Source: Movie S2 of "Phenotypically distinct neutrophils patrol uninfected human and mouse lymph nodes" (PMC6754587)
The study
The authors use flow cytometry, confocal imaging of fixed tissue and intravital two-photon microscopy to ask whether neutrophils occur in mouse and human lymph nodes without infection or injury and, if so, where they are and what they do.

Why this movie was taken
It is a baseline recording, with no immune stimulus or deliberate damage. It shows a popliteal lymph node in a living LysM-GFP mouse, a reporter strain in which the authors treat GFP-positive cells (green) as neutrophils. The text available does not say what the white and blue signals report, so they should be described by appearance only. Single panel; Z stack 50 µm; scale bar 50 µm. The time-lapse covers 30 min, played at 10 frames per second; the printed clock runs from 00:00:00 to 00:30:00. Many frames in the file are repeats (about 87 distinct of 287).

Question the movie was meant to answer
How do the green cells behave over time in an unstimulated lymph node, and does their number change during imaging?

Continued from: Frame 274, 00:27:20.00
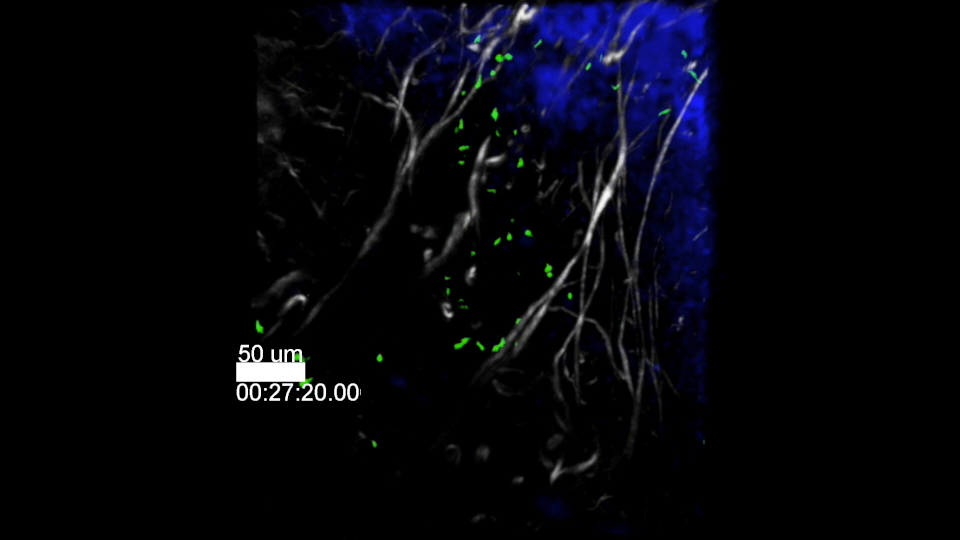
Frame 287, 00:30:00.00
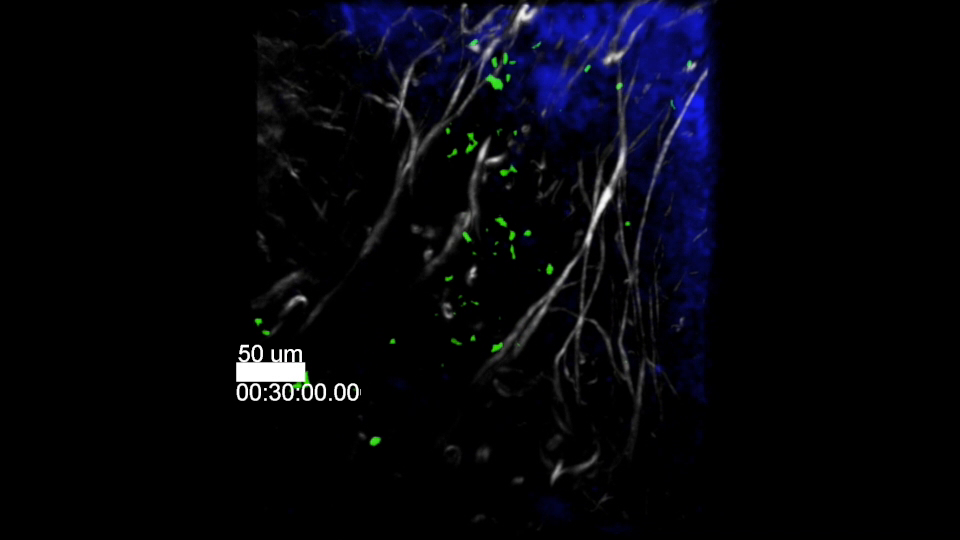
The neutrophils end the half hour still patrolling, pausing and meeting, without a large swarm. The nearest thing to one forms at the upper edge, where a hooked body at 28:40 gives way to a mass about 17 µm long by 29:20, with smaller bodies beside it. By 30:00 the mass is shorter and the group is still loose. Several cells probably overlap or touch there, perhaps on a shared local cue, but nothing streams in from farther away; the movie ends too soon to tell whether it would grow.

In the central gap, separate bodies join into a forked form at 28:00, then resolve into several, while the parked neighbour never leaves. Near the lower left, one cell barely moves until 28:40, then stretches and covers about 13 µm in 80 seconds (10 µm/min), ending compact.

The row beside the long strand thins as central and upper-edge bodies increase. GFP-covered area peaks at 29:20, about level with the first minutes, and full-sized bodies end at about 22 against 21 at the start. The visible population has therefore refilled after its mid-movie low, in a new distribution, with no net gain over the half hour.

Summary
Neutrophils in this unstimulated node behave as a loose population of crawling scouts among collagen strands. Several dozen GFP-positive bodies are scattered at 00:00, and within 40 seconds some move and change shape while the collagen holds still. Travelling cells repeatedly stretch, advance and become compact, typically at 4–11 µm/min (clear at 06:40), similar to patrolling and directed neutrophils in vaccinated popliteal nodes [PMC6881817]. Actin-driven protrusion and myosin-driven rear contraction would probably produce this cycle. Other cells stay parked, four sites being occupied for essentially all 30 minutes, so motility varies widely within the population.

Neutrophils meet briefly, then usually separate: a central pair lasts about three minutes (08:00–11:20), and bodies at the base of the long strand join and part repeatedly (18:00–23:20). None of these meetings draws in a converging stream, as self-amplifying LTB4 signalling would be expected to do. Bodies appear and vanish throughout, probably by crossing the limits of the 50 µm stack. By 30:00 they are denser near the upper edge and centre and sparser at lower left, where a loose group sat at 00:00.

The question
The movie answers the behaviour part clearly: without stimulus, neutrophils crawl, pause, reshape and meet transiently, and no large swarm forms (00:40, 06:40, 11:20, 23:20). In the companion laser-damage movie, by contrast, many neutrophil tracks run to the lesion. It answers the number part only partly. GFP-covered area falls by about 40% from 00:00 to 14:00 while collagen and tracer stay bright, then climbs back to its starting level by 29:20–30:00; full-sized bodies go from about 21 to 13–14 and back to 22. The number in view therefore changes, but with no net gain. One cell can appear as fragments, touching cells can merge, and cells leave the imaged depth, so this is not a cell count. The upper-edge group at 30:00 is unresolved. Imaging causes no obvious mass recruitment, but modest recruitment and entry from blood or lymph cannot be excluded; the Qtracker signal, meant to show venules, is too diffuse here to reveal crossing.

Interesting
1. Some GFP-positive cells seem anchored. Four bodies (central gap, beside the middle of the long strand, at that strand's base, and lower left) stay within about 10 µm of one site at nearly every time point, while most others come and go. They could be adherent neutrophils, cells engaged with another cell, or GFP-positive macrophages. Confidence is high for persistence, low for cause. Test with Ly6G labelling, photoconversion and integrin blockade.

2. Travelling neutrophils stop beside parked ones, at the base of the long strand (18:40–19:20) and beside its middle (26:00–27:20). Earlier pairings near this strand (03:20, 05:20) lay about 50 µm from the strand-base site, so one recurring meeting point is not shown. Overlap or chance could mimic contact. Confidence is moderate for the encounters, low for attraction. Test with 3D tracking against randomised positions and LTB4-receptor blockade.

3. Neutrophils shift regionally, with the lower left thinning and a loose group at the upper edge after 28:40. This could be local redistribution, an early abortive swarm or a depth shift. Confidence is moderate for the changed distribution, low for a shared cue. Test with longer, deeper stacks, drift correction and lower laser power.

